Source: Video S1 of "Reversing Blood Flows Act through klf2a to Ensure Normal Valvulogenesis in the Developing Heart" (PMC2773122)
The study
The authors use high-speed imaging of living zebrafish embryos to measure blood flow between the two heart chambers, then alter flow with morpholinos, lidocaine or temperature and examine heart valve formation and gene expression.

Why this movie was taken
It is part of the basic description of the heart, with no treatment mentioned. Embryos are stained with BODIPY-ceramide, a fluorescent dye used here to visualise valve structure and flow (grey). Heartbeats at 36, 72, 84 and 120 hours postfertilization (hpf) are shown; the age is printed top left, and the stages appear to follow one another. A = atrium, V = ventricle, where labelled. The bar below shows the authors' scoring of flow across the atrium-ventricle boundary during the beat: black (+) atrium to ventricle, red (-) ventricle to atrium, white (0) no flow; the triangle marks the current moment. The clock is in ms and probably restarts at each stage. High-speed confocal imaging is reported at 151 frames per second; playback speed is not stated. Scale bar 50 µm.

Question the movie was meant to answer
How do heart structure and the direction of blood flow between the chambers compare across these stages?

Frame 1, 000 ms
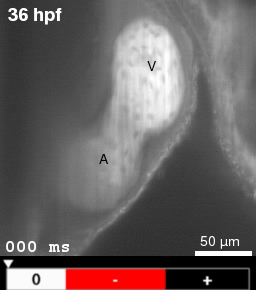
The embryonic zebrafish heart is a two-chambered pump, with the atrium collecting venous blood and passing it through the atrioventricular canal to the ventricle, which ejects it toward the outflow tract. Each chamber has an inner endocardium and an outer contractile myocardium, separated at this age by cardiac jelly. From other work, 36 hpf hearts have no valve leaflets, so direction depends on the sequence of contraction and on the canal narrowing, and blood can slip backward. Canal endocardial cells later build the leaflets, probably guided partly by the flow they sense. The movie compares this direction across ages.

Here the ventricle is rounded and full of blood: dye-rich plasma fills its lumen, and the small dark bodies suspended in it are probably blood cells excluding the dye. An open neck of lumen joins it to the atrium, with no leaflet resolved across it. The atrium is dimmer, perhaps because it lies partly out of focus, so its filling is harder to judge. The authors score no flow now, with reversal next and then forward flow. The reverse phase occupies more of the beat than the forward one, as expected without a valve, although duration alone does not give volume. The ventricle has probably just finished filling; one frame cannot show contraction.

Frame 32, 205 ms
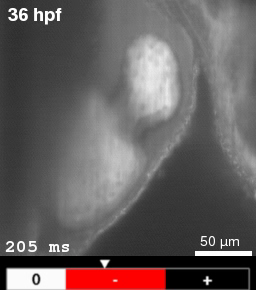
The ventricle goes into systole while the atrium relaxes and refills. The canal acts first: within about 33–66 ms the open neck between the chambers narrows to a dim gap while the ventricle is still full, matching the zero-flow score. With no leaflet resolved, the canal's muscle is probably squeezing the jelly-padded endocardium together as the contraction wave passes from atrium to ventricle. By about 106 ms the ventricular lumen is shrinking, and by 205 ms it has lost roughly a quarter of its length and width.

Meanwhile the atrium enlarges and brightens, supporting the earlier reading that it had just emptied. Venous return probably supplies much of this filling, but the authors score reverse flow from about 125 ms, so some ventricular blood must be leaking back. The seal is therefore probably brief or incomplete under ventricular pressure. I cannot follow blood cells through the gap here, nor see ejection into the outflow tract, so the leaked share remains unknown.

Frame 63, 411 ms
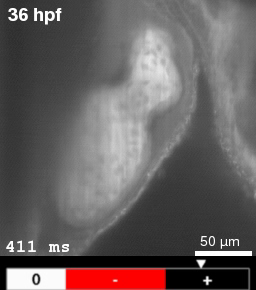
The ventricle finishes systole and begins to refill, but the canal reopens too early to protect it from backflow. Between 238 and 272 ms the dim gap gives way to continuous lumen while the ventricle is still shrinking; it is smallest near 305 ms. Streaks, probably fast-moving blood cells, slant from the ventricle into this neck during the scored reverse phase, supporting regurgitation. The canal muscle, having contracted first, probably also relaxes first, leaving no leaflet to hold the ventricular pressure. So early leakage may pass a poor seal, but the later leak has an open channel.

Near 340 ms the score switches to forward. The ventricle then widens and lengthens, and the neck broadens until the chambers form one continuous lumen by 411 ms. The atrium remains large, with no clear emptying yet, so this early filling probably owes more to ventricular relaxation and the pressure of the full atrium than to strong atrial contraction.

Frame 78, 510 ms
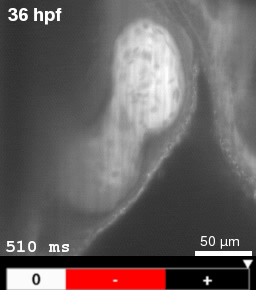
Atrial systole now drives the main filling of the ventricle and completes the beat. The atrium is still large at 424 ms, but from about 444 ms its walls draw inward, and by 510 ms only a tapering, dimmer lumen leads into the canal; some of that dimming may be tissue leaving focus. Over the same period the ventricle widens by roughly 40% and lengthens by about a quarter, with most of the gain before 477 ms. This reciprocal change supports the forward score and suggests that atrial contraction adds to the earlier passive filling. Some atrial blood could also return to the veins, which I cannot see.

The canal stays open and its junction shifts toward the emptying atrium, probably pulled by the atrial muscle and pushed by the swelling ventricle. The ventricle ends full and rounded, as at 0 ms, so one beat takes about 510 ms (roughly 115–120 beats per minute). Forward flow occupies about a third of it.

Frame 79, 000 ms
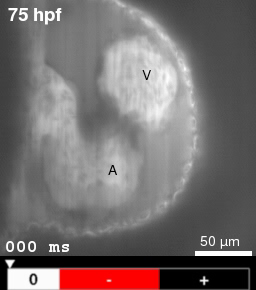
Between these stages the heart has been remodelled from a nearly straight path into a bent one, but its flow scoring has hardly changed. At the printed age of 75 hpf, the atrium and ventricle lie as distinct chambers inside the pericardial sac. The atrial lumen curves back toward what is probably the venous inflow. This fits cardiac looping, although the viewing angle, and perhaps the embryo, also differ.

The ventricle again starts the beat full, but a dim band of tissue now separates its lumen from the atrium's, where at 36 hpf the neck was open at 0 ms. The canal is probably closed, matching the zero-flow score, unless its lumen lies out of plane. From other work, canal endocardium is building valve tissue by this age; I cannot resolve a leaflet here.

Reverse flow still occupies about 40% of the scored beat, so the remodelled canal apparently does not yet prevent regurgitation, though its volume may have changed.

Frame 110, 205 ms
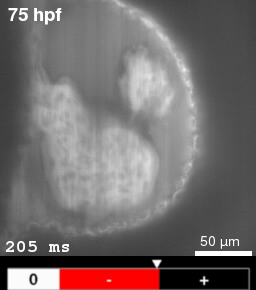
The ventricle contracts while the atrium refills, but the canal between them stays almost shut instead of reopening into a wide neck as at 36 hpf. Ventricular lumen shrinks slowly at first, fastest between about 50 and 145 ms, and by 205 ms has lost roughly a third of its width and length. Its margin becomes notched, perhaps where early trabeculae fold inward. The atrium enlarges and brightens over the same period, mostly before about 140 ms, probably fed largely by venous return.

Reverse flow is scored from about 70 ms to just after 205 ms, yet the tissue between the chambers stays dim, crossed only by a thin bright strand. The strand is clear from about 55 to 120 ms, faint for the next 50 ms, and clear again from about 170 ms. It may be plasma in a slit-like lumen or the stained membranes of apposed canal endocardium; its presence before reverse flow is scored means it does not by itself show a leak. If the slit is the main passage, regurgitation should now meet more resistance and carry less blood, despite its similar share of the beat. A wider opening out of plane remains possible, and I cannot follow blood cells through it.

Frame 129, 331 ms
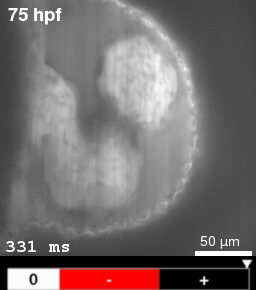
Atrial contraction now drives the ventricle's filling, travelling as a wave from the venous end toward the canal. The inflow arm of the atrium narrows first, between 205 and 265 ms, probably limiting backflow into the veins; the wall near the canal draws in later, as the inflow arm is already refilling.

Forward flow is scored from just after 205 ms, yet the ventricle hardly grows until about 265 ms. It then fills rapidly, mostly by 311 ms, ending roughly 50% wider and over a third longer. Compared with 36 hpf, less filling seems to come before atrial systole, perhaps because the tighter canal needs atrial pressure to open it.

The thin strand fits that order: it starts to widen near 250 ms, as the inflow arm closes, and by about 265–280 ms is a streaked channel joining both lumens, just as rapid filling begins. It was therefore probably a slit of plasma. By 331 ms this channel is narrow and dim again, suggesting that closure begins as filling ends. The beat lasts about 340 ms, nearly 180 per minute.

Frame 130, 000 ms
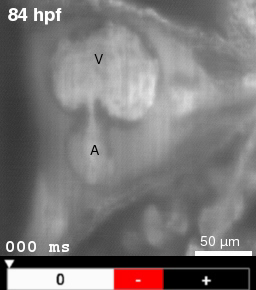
Between these stages the canal becomes better at holding ventricular blood back. At 84 hpf, reverse flow is scored for about 20% of the beat, half its share at 75 hpf. The no-flow phase has grown from about 22% to 44%, while forward flow still takes just over a third. The gain is therefore longer closure rather than longer filling, though durations do not give volumes.

The ventricle again starts full, and the atrium is small and dim, as expected after atrial systole. Ventricular lumen now bulges on both sides of the canal mouth, and dark tissue there flanks a single thin strand running into the atrium. With no flow scored, this strand is probably a nearly closed slit or apposed canal endocardium. The flanking tissue may include thickening valve tissue, which other work places here by this age, but I cannot separate it from canal muscle or resolve a leaflet. A different viewing plane could exaggerate the ventricle's change in shape.

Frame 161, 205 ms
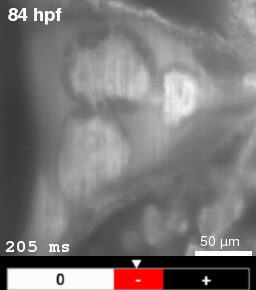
Ventricular systole now sends blood into the outflow tract while the canal holds for most of the ejection. The strand between the chambers fades by 33 ms, leaving a continuous dark band of tissue; it was therefore probably the last slit of plasma, squeezed out as the canal shut. From about 50 ms the compartment beside the ventricle, probably the outflow bulb (bulbus arteriosus), swells, brightens and fills with moving streaks, joined to the ventricle by a thin bright neck. It is nearly full by 139 ms, but the streaks continue until about 205 ms, when the ventricle has lost at least a quarter of its length and width.

The atrium enlarges clearly before reverse flow is scored, so venous return must supply that early filling.

Reverse flow is scored from near 170 ms, against about 70 ms at 75 hpf. A small tongue of ventricular lumen begins to push into the canal tissue slightly earlier, by about 145 ms, and deepens by 205 ms. A small dark knob stays beside it throughout, too long for a passing blood cell, so it may be valve tissue, though I cannot resolve a leaflet shape. The seal probably loosens as canal muscle relaxes, with valve tissue perhaps delaying the leak.

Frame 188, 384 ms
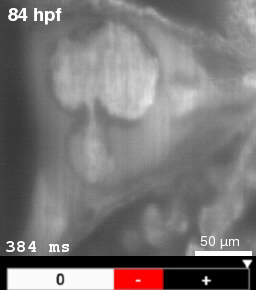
Pressure across the canal now reverses, and atrial systole refills the ventricle. At 232 ms the ventricular tongue is still shallow, and by 265 ms it has flattened while the atrial lumen points into the canal tissue, matching the scored switch near 250 ms. No wide channel appeared during reverse flow, so the leak was probably small, unless it passed out of plane.

Early forward flow is probably also slight: the ventricle is smallest near 298 ms, when the atrium is largest. By about 300 ms a thin strand of lumen bridges the canal; it becomes a clear channel by 325 ms as the atrium starts to contract. The ventricle becomes about 20% wider and at least 40% longer, mostly by 351 ms. By 384 ms the channel has thinned to the strand seen at 0 ms, closing a beat of about 390 ms (roughly 155 per minute).

The ventricle's bright neck into the outflow bulb fades by about 232–265 ms. The bulb shrinks steadily from about 205 ms, when its streaks stop, and roughly half of its swelling has gone before the ventricle starts to refill. Its elastic wall is probably recoiling and pushing blood onward once ejection ends, though it may also leave focus.

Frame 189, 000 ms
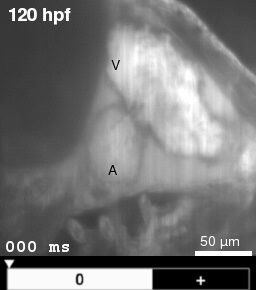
Between these stages the canal becomes a one-way gate: at 120 hpf the authors score no reverse flow at all. The no-flow phase now fills about 60% of the beat, against 44% at 84 hpf, roughly absorbing the old reverse phase, while forward flow takes about 40%. Closure therefore probably now extends over the end of ejection, when the younger canal leaked.

The ventricle again starts full, now elongated with the smaller, dimmer atrium tucked against its side, consistent with further looping, although the viewing angle may differ. Dark tissue closes the canal, and short dark projections extend from it into the ventricular lumen. These are probably valve leaflets, which other work describes as functional by 5 days (PMC4894956); pressed together by ventricular pressure, they could hold the seal without sustained canal contraction. One frame cannot show whether they move. The notched ventricular margin and mottled lumen probably reflect trabeculae, with blood cells adding to the mottling.

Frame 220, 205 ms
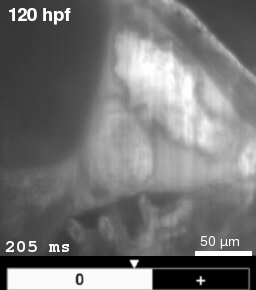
The ventricle ejects while the canal stays sealed, so the atrium refills without taking blood back. At 0 ms the dark projections point into the ventricular lumen; by 33–66 ms they have swung back against the canal, and a small hooked projection remains there at 205 ms. Moving like this as systole begins supports reading them as leaflets: rising ventricular pressure probably pushes them shut and then holds them, though canal muscle may help.

The ventricular lumen narrows by roughly a fifth and shortens less, mostly before about 139 ms. Its margin becomes deeply notched, as expected if contracting trabeculae crowd inward. A bright compartment beyond the ventricle's far end, probably the outflow bulb and only partly in view, fills with moving streaks from about 20 to 145 ms and then quietens. Most ejection probably falls in that time, although I cannot see the passage joining it to the ventricle.

The atrium widens by roughly 40%, also mostly before about 139 ms, so with no reverse flow scored, venous return must supply this filling. At 84 hpf, leakage had begun by about 170 ms with a tongue of lumen entering the canal; here no such tongue forms by 205 ms.

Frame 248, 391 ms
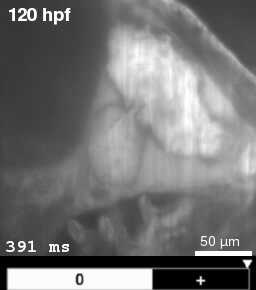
Atrial systole now refills the ventricle through a valve that opens forward without having leaked. Between about 210 and 240 ms the canal tissue and the adjoining wall first shift toward the ventricle, whose lumen narrows by a further tenth or more. The outflow streaks have already stopped, so this is perhaps a change of shape as contraction ends rather than more ejection. Forward flow is scored from about 236 ms, but the ventricle stays narrow and the atrium full until roughly 345 ms, so passive filling over those 100 ms is probably slight. Filling then comes in one burst: from about 350 to 391 ms the atrium loses about 30% of its width while the ventricle widens by roughly 40%.

No tongue of ventricular lumen enters the canal before the switch. As the atrium contracts, the projections swing into the ventricle between about 350 and 371 ms, and by 391 ms they flank a tapering bright streak from the atrium, probably plasma between leaflets. This reversal suggests pressure moves them, with canal muscle possibly assisting. The beat lasts about 395 ms (roughly 150 per minute). Across stages, scored backflow falls from about 40% to zero as the canal gains mobile valve tissue.

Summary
The atrium and ventricle contract in turn, and the canal between them determines whether ventricular pressure sends blood back. At 36 hpf the canal narrows by about 33–66 ms but reopens at 238–272 ms, while the ventricle is still shrinking. Backflow is scored from about 125 to 340 ms, before atrial systole completes filling by 510 ms. At 75 hpf the heart is bent and the canal reduced to a slit, yet backflow is still scored from about 70 to just after 205 ms. At 84 hpf the canal seals by 33 ms, and blood then enters what is probably the outflow bulb from about 50 to 205 ms. A tongue of ventricular lumen enters the canal from about 145 ms, and backflow is scored only late, at about 170–250 ms. At 120 hpf, dark projections, probably leaflets, swing back by 33–66 ms and no backflow is scored, while streaks in the partly visible outflow mark probable ejection from about 20 to 145 ms. The projections swing into the ventricle as the atrium contracts, from about 350 ms. Ventricular pressure probably closes them, with canal muscle possibly helping.

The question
The scoring bars answer the direction part clearly. Reverse flow occupies about 41% of the beat at 36 and 75 hpf, 20% at 84 hpf and none at 120 hpf. No-flow time rises from 22–24% to 44% and then 60%, while forward flow stays at 34–40%. The structural part is answered partly: an open neck (36 hpf, 0 and 411 ms) becomes a slit (75 hpf), a tighter seal (84 hpf, 33–145 ms), then mobile projections (120 hpf, 33–66 and 391 ms). Changing planes and poorly resolved leaflets limit this comparison. The movie shows neither backflow volume nor cause, and its second stage is printed 75 hpf, not 72.

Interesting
1. The canal narrows between 36 and 75 hpf without reducing backflow's share of the beat. Leak volume may fall while canal cells still experience reversing shear. I am moderately sure of the narrowing and unsure of volume. Volumetric imaging with blood-cell tracking would measure both.

2. The 84 hpf leak is scored only from near 170 ms, after the canal has held through most of ejection. Early sealing may mature first, with canal muscle relaxing before valve tissue can hold alone. I am fairly sure of the timing, but the mechanism is a guess. Calcium imaging of canal muscle alongside labelled endocardium would test it.

3. After forward flow is scored, the ventricle expands little for about 50 ms at 75 and 84 hpf and about 100 ms at 120 hpf, then fills in a burst as the atrium contracts. Early passive filling may be small, making these hearts depend on atrial systole. I am moderately sure, since one plane can miss expansion. Volumetric imaging while briefly silencing the atrium optogenetically would test this.

